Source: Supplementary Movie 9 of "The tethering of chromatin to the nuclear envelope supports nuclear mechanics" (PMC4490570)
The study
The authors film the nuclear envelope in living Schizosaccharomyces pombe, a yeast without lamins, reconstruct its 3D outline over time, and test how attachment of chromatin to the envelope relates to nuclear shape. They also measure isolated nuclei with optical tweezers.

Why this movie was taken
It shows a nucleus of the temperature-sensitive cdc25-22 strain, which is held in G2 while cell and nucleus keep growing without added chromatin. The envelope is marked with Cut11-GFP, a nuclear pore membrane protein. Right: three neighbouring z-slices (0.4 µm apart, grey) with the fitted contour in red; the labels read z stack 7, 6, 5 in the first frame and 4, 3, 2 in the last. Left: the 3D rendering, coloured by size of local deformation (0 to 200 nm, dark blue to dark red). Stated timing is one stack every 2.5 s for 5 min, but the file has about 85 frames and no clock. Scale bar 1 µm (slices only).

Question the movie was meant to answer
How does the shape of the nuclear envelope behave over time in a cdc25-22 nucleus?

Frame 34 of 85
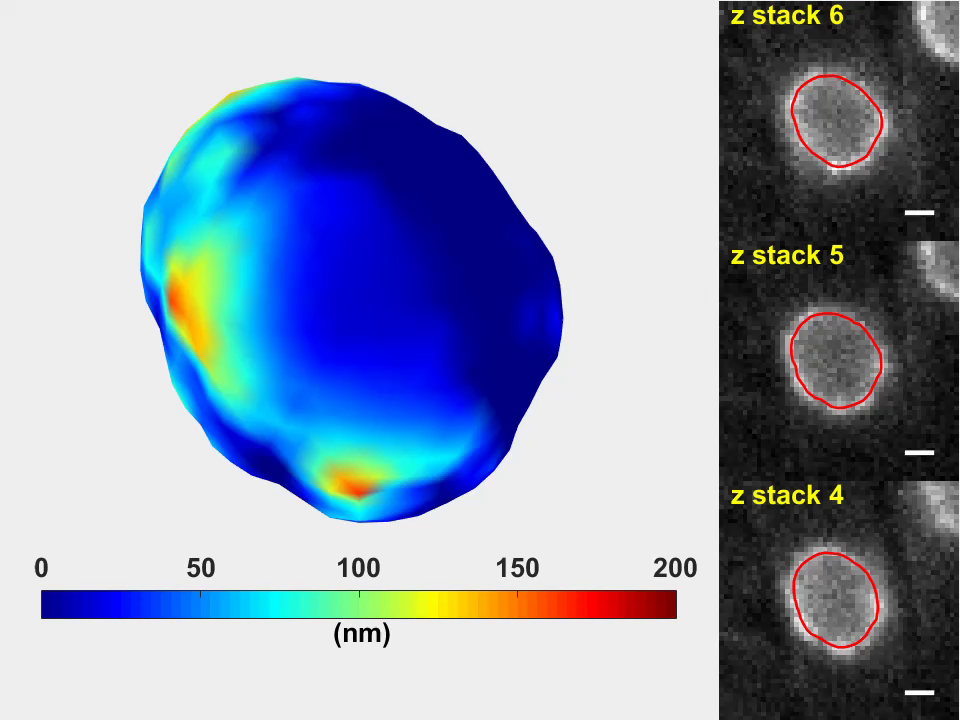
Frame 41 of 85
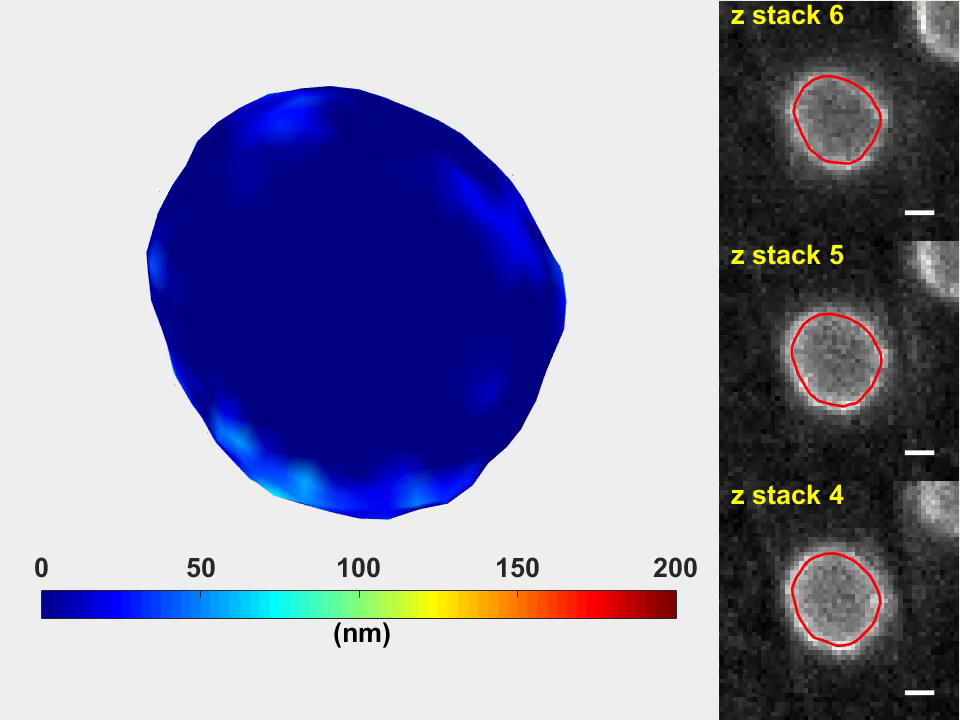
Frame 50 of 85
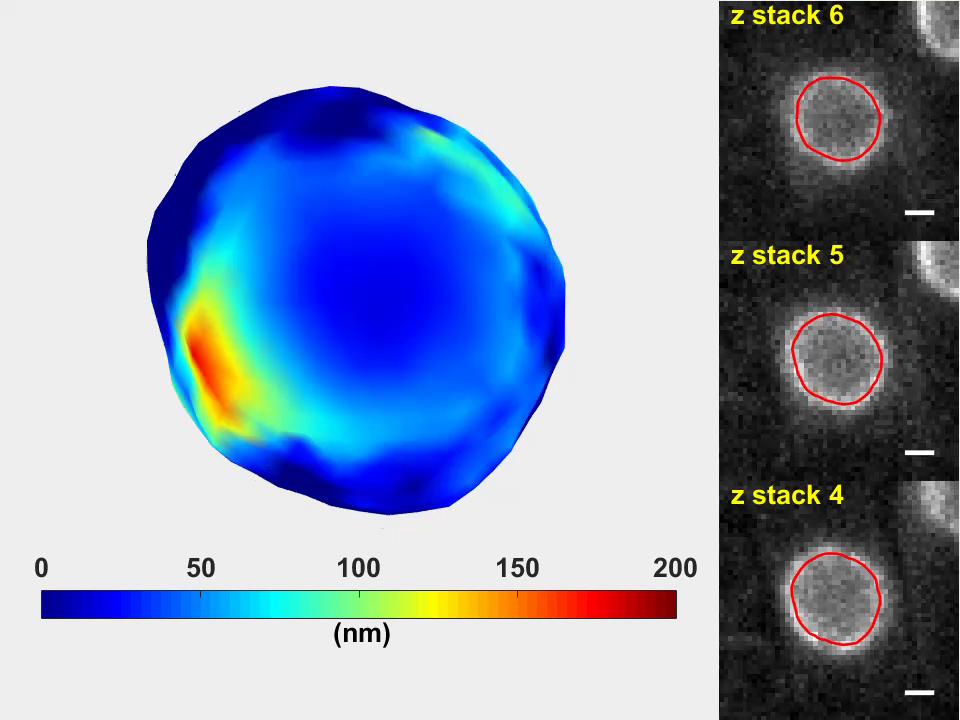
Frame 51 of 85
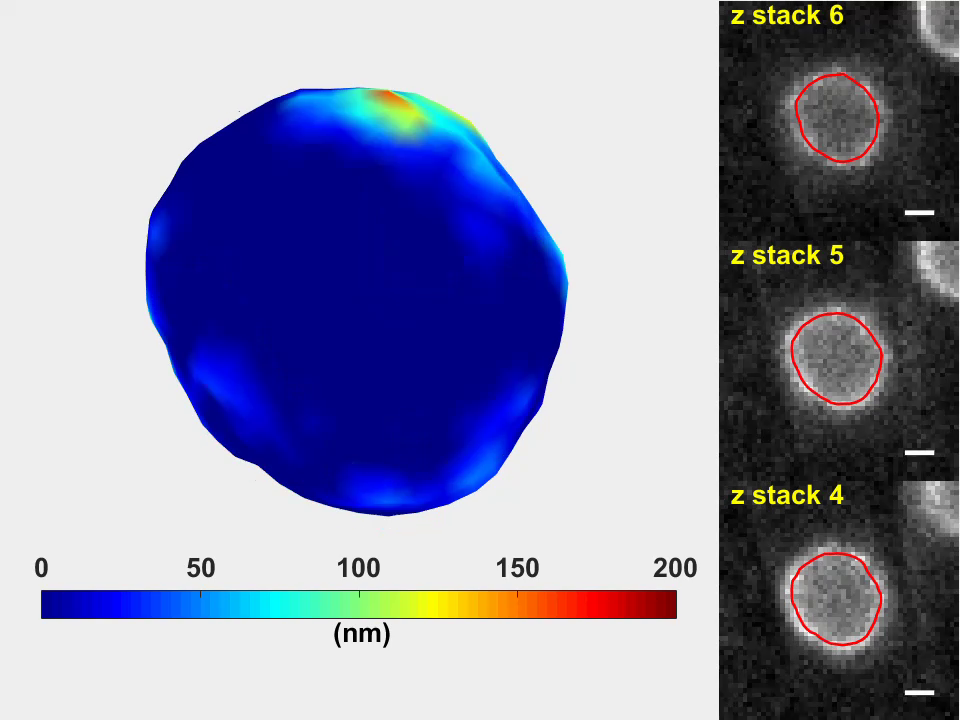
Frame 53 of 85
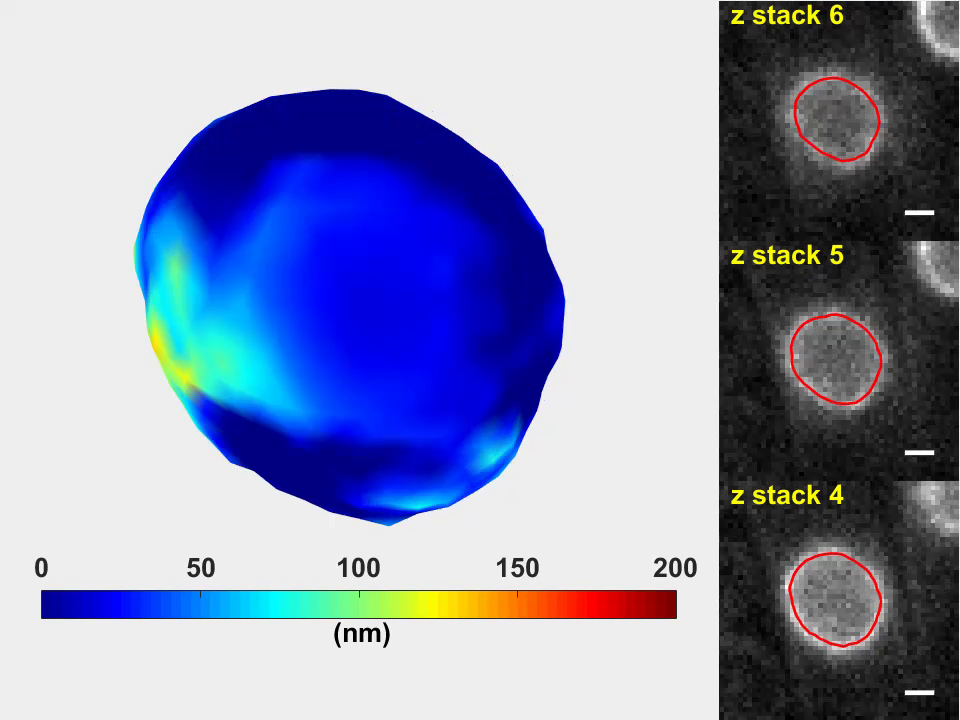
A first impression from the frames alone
The mid-movie calm may be the moment when the drifting shape crosses its own time average. Seen: deformation is lowest around frames 41 to 45, near the middle of the movie. Before it, bulges favour the ends; after it, they favour the flanks. Heights are often above 100 nm early and late. The notes found that rendered height follows distance outside the nucleus's own average shape (correlation about 0.6). Inference: if the reference is a time average, a nucleus that steadily rounds up must look bulged at its ends early, nearly undeformed midway and bulged on its flanks late. The calm and the relocation then need no change in pushing force. Part of the larger amplitude compared with the wild-type movie (above 100 nm in 58 of 85 frames against 20 of 86) could also come from this slow drift rather than faster fluctuation.

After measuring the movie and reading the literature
Slow rounding explains most mid-movie calm
One enlarged yeast nucleus slowly turned from oval to nearly round, and because its bulges were measured against its own average shape over the movie, this drift accounts for the bulges moving from ends to sides and for most of the quiet middle, though a brief extra lull remains unexplained.

Fission yeast nuclei are pushed by microtubules, and the source paper measures how far the envelope bulges. One enlarged cdc25-22 nucleus seems to go quiet halfway through its movie while its bulges move from ends to flanks. Did the forces change, or does the ruler make it look so?

The deciding test came out mixed. After the share of rim heat that follows the slow drift is subtracted, frames 41-45 are still among the quietest (69 against 96 nm, rank 3 of 81). A short extra lull, or chance in a window picked for being low, remains.

The events are in the pixels. Peak height at frames 41-45 is 68 nm against 107 nm overall. Rim height by thirds falls from 52 to 16 nm at the ends and rises from 10 to 73 nm at the flanks. Meanwhile the axis ratio falls from 1.26 to 1.07.

The authors define a fluctuation as radius minus its time average at that angle. A nucleus that rounds up must then look bulged at its ends early and on its flanks late, and lie nearest its average between. Outline deviation indeed grows with distance from mid-movie (rho 0.78), and the relation vanishes when one line per angle is removed (0.01). Outward peaks by thirds become flat (52, 58, 53 nm). The method finds an injected halving of amplitude every time, but a 20% dip only a third of the time, so a halving is excluded and a small dip is not. The switch also vanishes, partly by construction.

In the outline, 0 of 5 other movies shows a comparable U. The heat map is less specific: wild type and ima1 give 0.35 and 0.34 against 0.39 here. Other nuclei drift too, but less.

The rounding looks real: most occurs in frames 22-54 with unchanged slice labels, brightness is steady, and area does not fall. It is stepwise, and not purely ellipsoidal, because the lower-left flank also fills in.

For amplitude, linear detrending removes 71% of this nucleus's excess variance over one wild-type nucleus, and fast residuals scaled to radius are equal. With one nucleus per strain this cannot bear on the pooled result in Fig. 3c; it only suggests recomputing it after detrending.

The paper gives the reference and one early contour, but none of the text passages or figures I saw shows a shape time course. The switch and broad trough are mainly a reference effect; the cause of rounding is untested.

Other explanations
1. A modest real lull (20-30%) adds to the reference effect at frames 41-45. For: residual heat rank 3/81. Against: outline residual 28 nm lies inside its shift null of 26-41; the window was chosen because it was low. About 0.4; could also be chance. 
2. A real pause in pushing explains the whole calm and switch. Against: detrended thirds are flat and a halving would have been detected. About 0.07. 
3. Rounding is a focus or slice-switch artefact. Against: labels switch at frames 22, 55 and 73, yet the largest change (mode 2 0.112 to 0.058) is inside 22-54; rim brightness steady. The centre slice shifts by about 1.2 um, so the lower cap may leave the stack late and late cap heights are unsafe. About 0.07. 
4. Oval nucleus turning end-on. Against: area 7.84, 8.07, 7.98 um2, no fall. About 0.05. A flattened nucleus turning about its long axis is not excluded. 
5. The drift is itself a few lapsing pushes along the long axis (elongated at frames 1-7, 21-27 and less near 65). Compatible with the reference effect; about 0.5 as its cause, untested.

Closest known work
PMC4490570 (source, opened): nearest. Same nucleus and reference; reports larger RMSF and slower decay in cdc25-22. Left as new: this nucleus's slow rounding and its effect on the deformation map. 
PMC10338514 (opened passages): HeLa nuclear shape fluctuations; for invaginations it subtracts an early-frame mean rather than a whole-movie mean, so it differs in reference and cell type. 
PMC6829894 (opened passages): review repeating the source conclusions; the passages returned do not raise drift. 
PMC6283589 (opened passages): membrane fluctuation imaging in under a second before averaging; not nuclei. 
PMC1993828 and PMC2222239: abstracts only, not opened; vesicle-like yeast nuclear shape and budding yeast nuclear shape.

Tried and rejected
Slice switching, bleaching and end-on rotation as sources of rounding. Per-frame ellipsoid removal as a sufficient correction. A single step as clearly better than a line. Claim that other movies lack drift: withdrawn; linear trend exceeds phase-random surrogates in heh2 (p 0.043) and the triple mutant (p 0.012), and ima1 has 24% linear variance and also rounds (mode 2 0.048 to 0.020), against 48% here. Claim that no other movie has a U: narrowed to the outline, since heat maps of wild type and ima1 show it. The grey-level edge fails in the triple mutant (r 0.37) and is not used there. Label detector of a check missed the switches and was redone in a check. Searches on drift or detrending of nuclear shape found nothing closer. Nanometres depend on the 29-pixel, 1 um bar.

